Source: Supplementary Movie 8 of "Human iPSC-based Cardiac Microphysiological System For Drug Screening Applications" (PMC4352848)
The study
The authors load cardiomyocytes derived from human induced pluripotent stem cells into a microfluidic PDMS chip, where they form a 3D microtissue, and test its response to four drugs, using beat rate as the readout.

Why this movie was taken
It is the drug-exposed recording for verapamil, which blocks L-type calcium and hERG potassium channels; Supplementary Movie 7 is the baseline before the drug. The caption gives 90 min exposure to 1 nM. Single panel, transmitted light (methods: bright field), no fluorescent marker. The central cell chamber holds the tissue; comb-like rows of 2 µm wide microchannels above and below connect it to two media channels (30–40 µm wide) that deliver nutrients and drug by diffusion. Tissue was tested in serum-free medium at least 5 days after loading. Methods state acquisition at 10–20 frames per second, but the exact rate for this file is not given. There is no printed clock or scale bar.

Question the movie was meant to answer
How does the microtissue move, and how often does it beat, during exposure to verapamil?

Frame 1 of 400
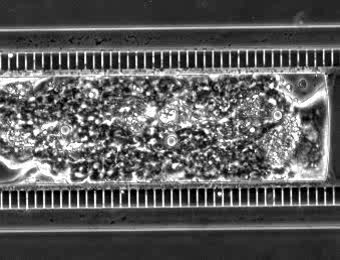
Human iPSC-derived cardiomyocytes have packed into a dense 3D microtissue that nearly fills the chamber. The rows of 2 µm channels on either side act like a vessel wall: too narrow for cells to crawl through, they let nutrients and verapamil diffuse in from the media channels. Cardiomyocytes of this kind typically fire spontaneously. Gap junctions pass each depolarization between cells, L-type channels admit calcium, the sarcoplasmic reticulum releases more, and myofilaments shorten until calcium is cleared and hERG current helps repolarize the membrane. Verapamil should weaken calcium entry, and with it contraction and possibly pacemaking, while its hERG block opposes the shortening of the action potential. At 1 nM, well below the concentrations usually reported to block half the L-type current, the effect may be small.

The tissue is intact and confluent across the chamber's width, with individual cell borders hard to resolve through its thickness. It pulls into smooth, concave edges beside cell-free gaps at the end wall and along one side, suggesting tension between anchorage points. The few round, refractile bodies are probably loosely attached or dead cells, and cannot be blamed on the drug without the baseline. One frame cannot show whether the tissue is contracted or resting; beating must come from motion.

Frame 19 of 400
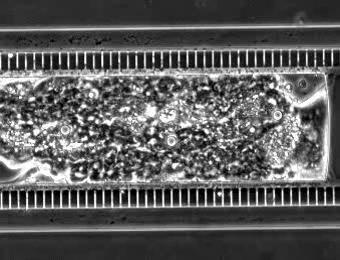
The microtissue contracts once in this interval, so it remains excitable and mechanically active in verapamil. The cells hold still through frame 11. By frames 12 and 13 their fine texture has shifted throughout the tissue, most strongly in the part farther from the end wall and on its upper side, while the chamber walls and microchannels stay fixed, so this is tissue motion rather than stage drift. Displacement has largely gone by frame 15.

At the stated 10–20 frames per second, the movement lasts about 0.15 to 0.4 seconds, fitting a calcium-driven twitch. The refractile bodies in mid-tissue move less than the cells around them, perhaps because they are only weakly coupled to the shortening cells. The tissue edge beside the lower gap is drawn along with the twitch, so shortening reaches this free border, although all of the displacement is small. Slight texture differences left at frame 19 are too faint, in compressed video, to show incomplete relaxation. One twitch gives neither a rate nor a drug effect.

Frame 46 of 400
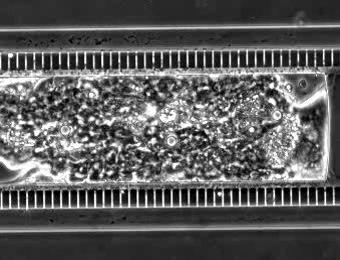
The microtissue is beating rhythmically: it twitches again at about frame 30 and is contracting once more at frame 46. With the twitch at frame 13, that puts beats about 17 frames apart, or roughly 35 to 71 per minute across the stated 10–20 frames per second, so pacemaking and calcium-triggered shortening persist in 1 nM verapamil. In the recording made before the drug, tissue in what appears to be the same chamber twitches about every 10 frames, so this rhythm is slower if the two files share a frame rate.

The cells shorten within about two frames, largely recover by frames 31 to 32, then rest through frame 44. This probably reflects rapid calcium release, then reuptake and extrusion, and a quiet interval while the pacemaker membrane recovers and depolarizes. Texture shifts across the whole tissue within the same frames, consistent with gap-junction coupling, though too coarsely timed to trace conduction.

At frame 46 the tissue edge beside the lower gap is drawn inward again along with the cells, as it was at frame 13.

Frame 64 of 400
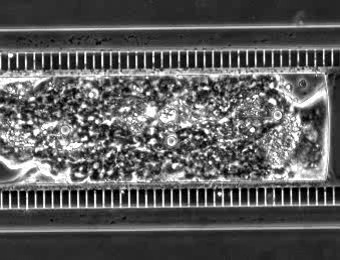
The microtissue relaxes from the twitch caught at frame 46 and then stays quiet through frame 64. The tissue edge beside the lower gap and the nearby cell texture are back in place by frame 49, then hold through the later frames. This repeats the quick recovery of the previous beat, so the cells probably still clear calcium effectively, through sarcoplasmic reticulum uptake and sodium-calcium exchange, in 1 nM verapamil. Anchorage and the tissue's elasticity likely help pull the edge back out.

The 17-frame spacing predicted a contraction beginning near frame 62, but the cells are at rest in every frame from 50 to 64. This cycle is therefore a little longer than the previous two, probably because pacemaker cells are reaching threshold slightly later. Spontaneously beating cultures vary in this way, so one late beat would not show a progressive action of verapamil.

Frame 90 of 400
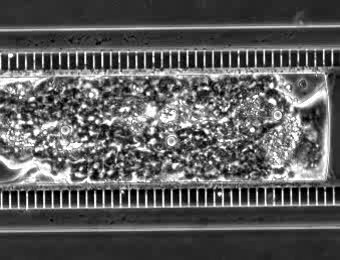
The microtissue beats twice in this interval, so pacemaking and calcium-triggered shortening continue in 1 nM verapamil. The first twitch begins at frame 66 and peaks at 67, about 20 frames after the contraction peak just after frame 46. The second peaks at frame 84, another 17 frames on. The cells hold still from frame 72 through 81 and shorten by 83; recovery has begun at 85 and is largely complete by 86. Shortening takes about two frames and recovery two to three, as expected if calcium is released quickly and cleared only slightly more slowly.

The cells and the tissue edge beside the lower gap return to their resting position after both beats. Faint texture differences among lower-side cells at frame 90 do not outlast the video's periodic refresh at other beats, so they are no evidence of slow relaxation there.

Cycles of 17, 17, 20 and 17 frames, roughly 30 to 71 per minute at the stated frame rates, show a pacemaker with modest beat-to-beat variation and no skipped beat.

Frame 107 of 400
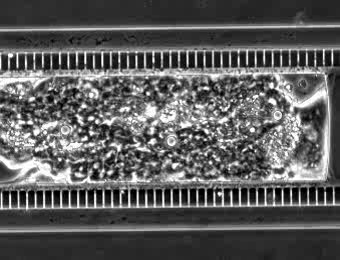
The microtissue beats again on schedule, so its pacemaking and excitation-contraction coupling continue in 1 nM verapamil. The cells stay still from frame 90 through 99. By 100 and 101 they have shortened, with texture shifting across the whole tissue, most strongly in the part farther from the end wall, and the edge beside the lower gap drawn along. Displacement has eased at 102, and the cells are close to rest by 103 to 104.

The twitch peaking at 101 follows the one at 84 by about 17 frames. The mean cycle from frame 13 is therefore between 17 and 18 frames, or roughly 34 to 68 per minute at 10–20 frames per second. The slightly longer cycle that ended at 67 looks like beat-to-beat variation in pacemaker depolarization, not progressive slowing.

The cells barely change between 90 and 99, so calcium clearance and elastic recoil from the previous beat had finished well before this one began.

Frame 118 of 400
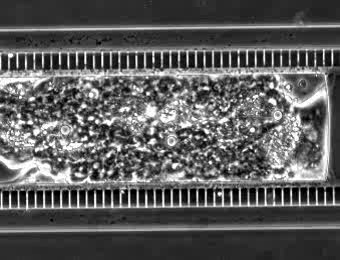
The microtissue finishes relaxing from the beat at frame 101 and then rests through the whole of this interval, including frame 118. The cells and the tissue edge beside the lower gap hold their positions, a quiet phase in which pacemaking cells are probably drifting back toward threshold after calcium has been cleared.

Among lower-side cells, thin streaks seen at 107 give way to a more granular pattern, but the change comes in one step at a video-compression refresh and does not move the cells, so it is not a contraction.

The last beat is now 17 frames back and no new shortening has begun, so this cycle is already at least as long as the typical earlier one. A slightly late beat would fall within the variation already seen and would not point to progressive slowing in 1 nM verapamil.

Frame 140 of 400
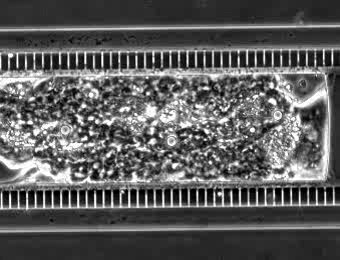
The microtissue beats once here: it starts to shorten at frame 119, peaks at 121, and has largely relaxed by 123 to 124. Texture shifts across the whole tissue, most strongly in the part farther from the end wall, and the edge beside the lower gap is drawn along. Full shortening and recovery therefore fit within about five frames, as before, with myofilaments probably releasing as calcium is pumped back into the sarcoplasmic reticulum and extruded, and anchored neighbours helping to restretch the cells.

The beat follows the one at 101 by about 20 frames. From 125 through 140 the cells rest without any further contraction, although a cycle of 17 frames would have brought one near 138. Two cycles in a row are thus longer than the typical early one, so pacemaking cells are reaching threshold later than before. Ordinary drift in a spontaneous rate could do this, and two cycles do not distinguish it from an action of 1 nM verapamil.

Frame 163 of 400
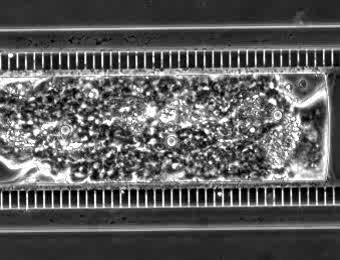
The microtissue beats once near the start of this interval, shortening at frame 141, peaking at 142 to 143 and partly relaxed at 144, where lower-side cells near the gap still look shifted. By 145 the cells and their edge beside the gap are back at rest, and they hold there through 163.

This beat comes about 22 frames after the one at 121, the longest cycle so far, or roughly 27 to 55 per minute at 10–20 frames per second. The quiet that follows has lasted 18 to 20 frames since full relaxation, so the next beat is also late compared with the early 17-frame rhythm. Each beat is still a full contraction, so the delay probably lies in the pacemaker's approach to threshold rather than in excitation-contraction coupling. A longer spell of this kind would not by itself implicate 1 nM verapamil, and the intact, relaxed tissue gives no sign of sustained contracture.

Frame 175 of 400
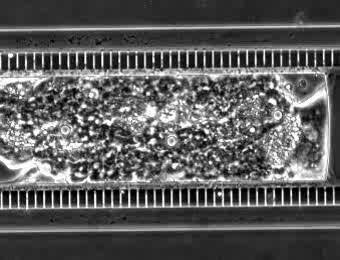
The microtissue beats once, starting at frame 164, peaking at 165 to 166 and largely relaxed by 168, so it still fires and shortens in 1 nM verapamil. Cell texture and the tissue edge beside the lower gap move together through this twitch, settle by about 169, and then hold through 175.

The beat follows the one at 142 to 143 by about 23 frames, the longest cycle so far, or roughly 26 to 52 per minute at 10–20 frames per second. After cycles near 17 frames at first, the last three have been about 20, 22 and 23, so pacemaking cells have been reaching threshold progressively later over this stretch. Gradual drift in the diastolic depolarization could produce this, but three cycles cannot show a lasting trend.

The twitch itself keeps its size and quick recovery, which suggests that calcium removal and elastic recoil are still effective, with no visible sustained contracture.

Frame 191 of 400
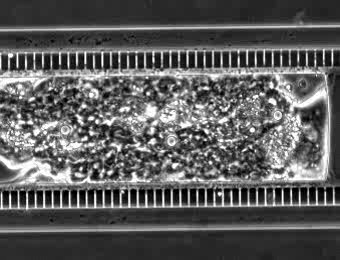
The microtissue fires again, so pacemaking and calcium-triggered shortening continue in 1 nM verapamil. The cells stay at rest from frame 175 through 183. They shorten at 184, peak at 185 and are still mostly contracted at 186, with texture breaking up across the part farther from the end wall while the larger refractile body there hardly moves. Most of the displacement is gone by 187.

The twitch at 185 follows the one at 166 by about 19 frames, so the run of lengthening cycles has not continued. Nine cycles since frame 13 average about 19 frames, or roughly 31 to 63 beats per minute at 10–20 frames per second, wandering between 17 and 23. This looks more like a pacemaker with variable timing than one that is steadily slowing.

By 191 the cells are back close to their resting texture, so calcium clearance and elastic recoil still finish within a few frames of the peak.

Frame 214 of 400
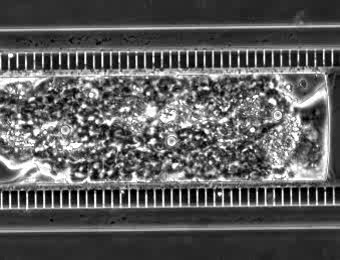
The microtissue beats once in this interval, so its cells are still firing and shortening in 1 nM verapamil. They hold still from frame 191 through 203, shorten at 204, peak at 205 and remain largely contracted at 206, with texture displaced on both the upper and lower sides and the edge beside the lower gap drawn along. By 207 to 208 most of the displacement has gone, and the tissue is at rest through 214.

The beat follows the one at 185 by about 20 frames, or roughly 30 to 60 per minute at 10–20 frames per second, within the range of earlier cycles. Shortening within two frames and recovery within about three again suggest fast calcium release and effective clearance. The return to the same resting shape argues against a developing contracture.

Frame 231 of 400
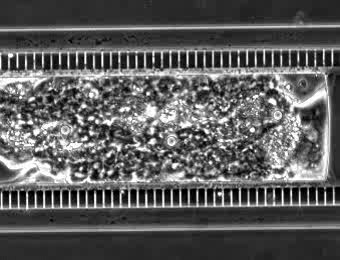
The microtissue fires again at frame 225, so its cells are still pacing and shortening in 1 nM verapamil. They stay at rest from frame 214 through 223. At 224 and 225 fine texture shifts across the tissue, most strongly among upper-side cells in the part farther from the end wall, and the edge beside the lower gap moves with it. Displacement has eased at 226, and by 228 to 229 the cells are settled, again consistent with prompt calcium clearance and elastic recoil.

This beat follows the one at 205 by about 20 frames, the same as the cycle before it, or 30 to 60 beats per minute at 10–20 frames per second. After the longer cycles that ended at 166, the pacemaker has been steady at 19 to 20 frames for three beats, so the rhythm shows no continuing slowdown.

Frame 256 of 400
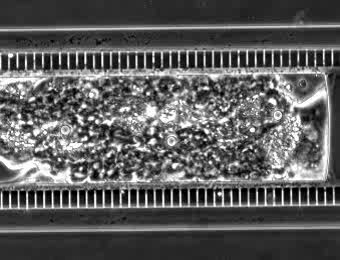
The microtissue fires again at frame 245, so pacemaking and calcium-triggered shortening continue in 1 nM verapamil. The cells stay close to rest from frame 238 through 243. They shorten at 244 and 245, with texture shifting on both the upper side and the lower side near the gap, most strongly in the part farther from the end wall. Most of this has eased by 247, and the tissue rests from 249 through 256, so calcium removal and elastic recoil probably remain prompt.

This is the third cycle in a row of about 20 frames, or 30 to 60 beats per minute at 10–20 frames per second, so the pacemaker is holding a steady interval.

Around this beat a small patch of cells on the upper side, farthest from the end wall, comes to rest in a slightly different position, by less than the distance those cells move in a beat. The cells there may have slipped or remodelled an attachment; the rest of the tissue shows no comparable shift, so this is not a general contracture.

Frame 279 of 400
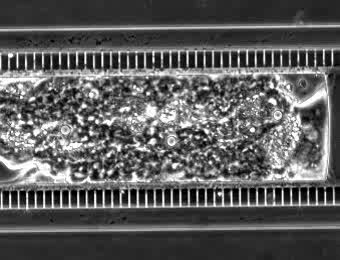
The microtissue beats once in this interval, with a full twitch at frames 261 to 263 that peaks at 262, so pacemaking and shortening continue in 1 nM verapamil. The cells are still at rest at 260. By 264 relaxation is nearly complete, which leaves only a slight alteration among upper-side cells in the part farther from the end wall, and the tissue has settled by 265 to 267.

The beat follows the one at 245 by about 17 frames, or roughly 35 to 71 per minute at 10–20 frames per second, matching the shortest cycles at the start of the recording. Pacemaker timing is therefore fluctuating rather than slowing steadily. The cells keep the same resting shape from 267 through 279, so myofilaments are probably releasing fully between beats, with no visible contracture building up.

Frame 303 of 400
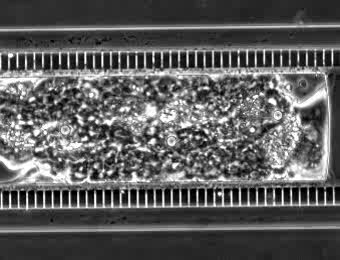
The microtissue beats twice here, so pacemaking and excitation-contraction coupling persist in 1 nM verapamil. The first twitch starts at about frame 280, peaks at 282 and has largely relaxed by 284 to 285. The cells then keep a steady resting texture through 299, a quiet phase of about 14 frames in which pacemaking cells probably drift back toward threshold. They shorten again at 300, peak at 301, and are mostly recovered by 303. Fine detail shifts most clearly among upper-side cells in the part farther from the end wall, and the edge beside the lower gap is drawn along with each beat.

The two cycles are about 20 and 19 frames, or roughly 30 to 63 beats per minute at 10–20 frames per second, within the range seen earlier. Full shortening takes about two frames and recovery about two or three, consistent with prompt calcium clearance and elastic recoil.

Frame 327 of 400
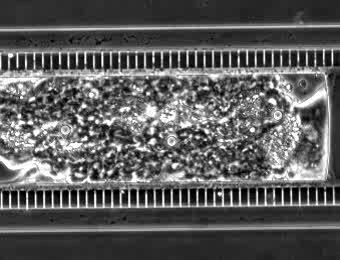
The microtissue fires again near frame 318, about 17 frames after the twitch at 301, so pacemaking cells have reached threshold at close to the early interval in 1 nM verapamil. The cells keep a steady resting texture from 309 through 316. By 318, the bright streaks between mid-tissue and the lower gap have broken up and nearby cells on the upper side have shifted, while the refractile body among them stays put. Slight displacement remains at 320, and the cells are settled from 323 through 327. Shortening within about two frames, with recovery within about three, again suggests that calcium release and clearance both remain effective.

This cycle gives roughly 35 to 71 beats per minute at 10–20 frames per second. Short cycles of 17 frames thus still occur among longer ones of 19 to 23, which argues against progressive slowing and for a pacemaker whose timing wanders from beat to beat.

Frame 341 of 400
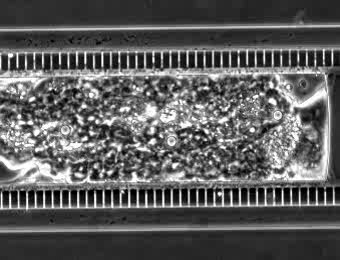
The microtissue fires again at frames 337 to 339, so pacemaking cells still reach threshold and trigger shortening in 1 nM verapamil. The cells hold their resting texture from 327 through 336. At 338 and 339, fine detail has shifted among cells on the upper side near the channel wall, thin upright streaks have appeared among lower-side cells toward mid-tissue, and the edge beside the lower gap is drawn along, while the refractile body barely moves. By 340 to 341 most of the displacement has gone, so relaxation is nearly finished within two to three frames of the peak; the streaks that linger do not by themselves show continued contraction.

The cycle since 318 is about 20 frames, or 30 to 60 beats per minute at 10–20 frames per second. The average since frame 13 is about 19 frames, with individual cycles between 17 and 23, which fits a pacemaker that wanders between shorter and longer cycles better than steady slowing.

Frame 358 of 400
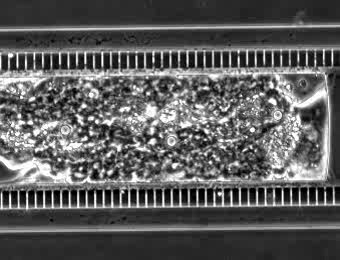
The microtissue shows no new twitch in this interval and rests throughout. Cell positions have settled from the beat at 338 by about 344, and the edge beside the lower gap holds still to 358. The upright streaks left among lower-side cells give way to a granular texture at 349 in a single step, which is a video-compression refresh clearing stale texture, not late recoil, so it carries no information about how verapamil affects relaxation.

The quiet phase has now lasted about 17 frames since the cells relaxed. Pacemaking cells are probably drifting toward threshold again after calcium has been cleared, and with the last beat 20 frames back, this cycle is already as long as the one before it. Its length lies within the range seen earlier and is not evidence of progressive slowing.

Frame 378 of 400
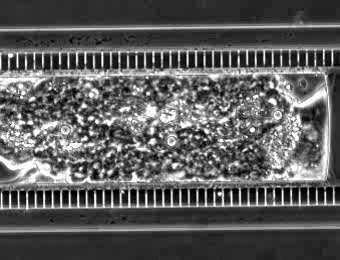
The microtissue fires again, starting at frame 359 and peaking at 360 to 361, so the quiet cells at 358 were in late diastole. At the peak, fine detail has shifted among upper-side cells near the channel wall and among cells between mid-tissue and the lower gap, while the refractile body there nearly holds its position. Most of this has eased by 362 to 363, and the cells rest through 378, again fitting prompt calcium clearance and elastic recoil in 1 nM verapamil.

The cycle since 338 is about 22 to 23 frames, or 26 to 55 beats per minute at 10–20 frames per second, equal to the longest seen, around 143 to 166. Cycles average about 19 frames both up to 185 and since then, so one long cycle here repeats the earlier wandering rather than showing that pacemaking has slowed during the recording.

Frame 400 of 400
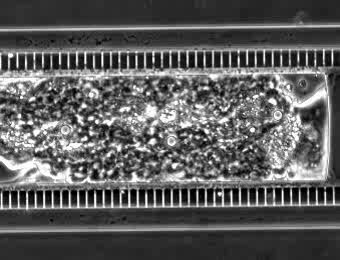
The microtissue fires one last time at frame 380, about 19 frames after the twitch at 361, so pacemaking and calcium-triggered shortening persist in 1 nM verapamil to the end of the recording. The cells shorten at 379, peak at 380 and are still contracted at 381. At 382 relaxation is well advanced, leaving only slight shifts among upper-side cells and in the streaks toward the lower gap. The tissue is settled by 385 and then holds through 400, probably in late diastole, with pacemaking cells drifting back toward threshold.

Nineteen cycles since frame 13 average about 19 frames, or 31 to 62 beats per minute at 10–20 frames per second, ranging from 17 to 23 without a sustained trend. In the recording made before the drug, cycles average about 10 frames, so over this window the tissue beats about half as often in verapamil if both files were taken at the same rate. Apart from a small shift in one patch on the upper side farthest from the end wall, resting shape is unchanged, with no contracture or visible loss of tissue integrity.

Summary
Human iPSC-derived cardiomyocytes form a confluent microtissue, fed by diffusion through narrow side channels, and keep firing spontaneously in 1 nM verapamil. Each beat probably couples depolarization to calcium release and myofilament shortening, then calcium clearance and elastic recoil restore resting shape. The tissue makes 20 brief twitches, peaking near frames 13, 30, 47, 67, 84, 101, 121, 143, 166, 185, 205, 225, 245, 262, 282, 301, 318, 338, 361 and 380. Each stays above half its peak for about three frames and is followed by a longer rest. The whole tissue moves within the same frames, most strongly on the upper side farther from the end wall. Resting position is stable, apart from a slight shift of one small patch there between about frames 241 and 253.

Cycles average about 19 frames in both halves of the recording, so the rhythm wanders but does not slow progressively.

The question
The microtissue moves in brief, small twitches that return to the same resting shape almost everywhere. It beats 20 times in 400 frames, with a mean cycle of about 19.3 frames (range 17 to 23). That is 31 to 62 beats per minute at 10–20 frames per second; this file's exact rate is unstated.

Supplementary Movie 7, the recording before the drug, appears to show the same chamber, with the same arrangement of landmarks. It has 39 twitches in 400 frames, about one every 10 frames. If both files share a frame rate, the tissue beats about half as often in verapamil, in line with the caption's stated decrease. A different frame rate is unlikely to explain this: it would stretch or shrink twitch and cycle together, whereas cycles nearly double while twitches become slightly shorter, from about four frames to three. Movie 3 of the same paper, said to beat at 55–80 per minute, has a cycle of about 8 frames. Its frame rate is therefore about 7 to 11 per second, so if all files were taken near 10, the rates here are probably about 60 before and 31 after.

The comparison is one tissue at two times, so drift over 90 minutes cannot be separated from drug action. Contraction is not obviously weaker, but focus and texture differ too much to compare strength closely. I see no contracture.

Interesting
First, the slowing is large for the dose. In expressed human channels, verapamil half-blocks L-type current at about 79 nM and hERG at about 831 nM (PMC4663487), which would leave only a few percent of calcium current blocked at 1 nM. In engineered human heart tissue, force fell at 30 nM and above (PMC10352809). The pacemaking cells may be unusually sensitive, the true concentration may differ, or the rate may have drifted. Because the cycle nearly doubles, alternate impulses might also fail to capture the tissue, though the variable intervals argue against a strict two-to-one pattern. I am confident of the difference in frames and unsure of its cause. Untreated time controls, a dose series with washout, and voltage mapping would test it.

Second, the pacemaker's cycle wanders in drug: mostly 17 to 20 frames, with 20, 22 and 23 between 101 and 166 and another 23 before 361. The baseline is nearly metronomic at 9 to 10 frames, except for a spell of cycles up to 14 late in that file. I am confident of the variation, not of whether it comes from diastolic depolarization or competing pacemaker sites. Longer timestamped recordings with voltage mapping would test it.

Third, the contracted fraction of the cycle falls from about 39% before the drug to about 16%, a ratio that does not depend on frame rate. Most of this is longer rest, with a somewhat briefer twitch. Reduced calcium entry could shorten the twitch, but I am only moderately confident, since sampling and compression blur its timing. Faster imaging with voltage and calcium dyes would separate calcium-channel from hERG effects.

Fourth, cells toward the end wall move in the same frames as the rest but about half as far as those on the far upper side, so they appear coupled but perhaps more tightly anchored or less contractile. Whole-field motion and calcium mapping, followed by troponin and fibroblast-marker staining, would distinguish these.

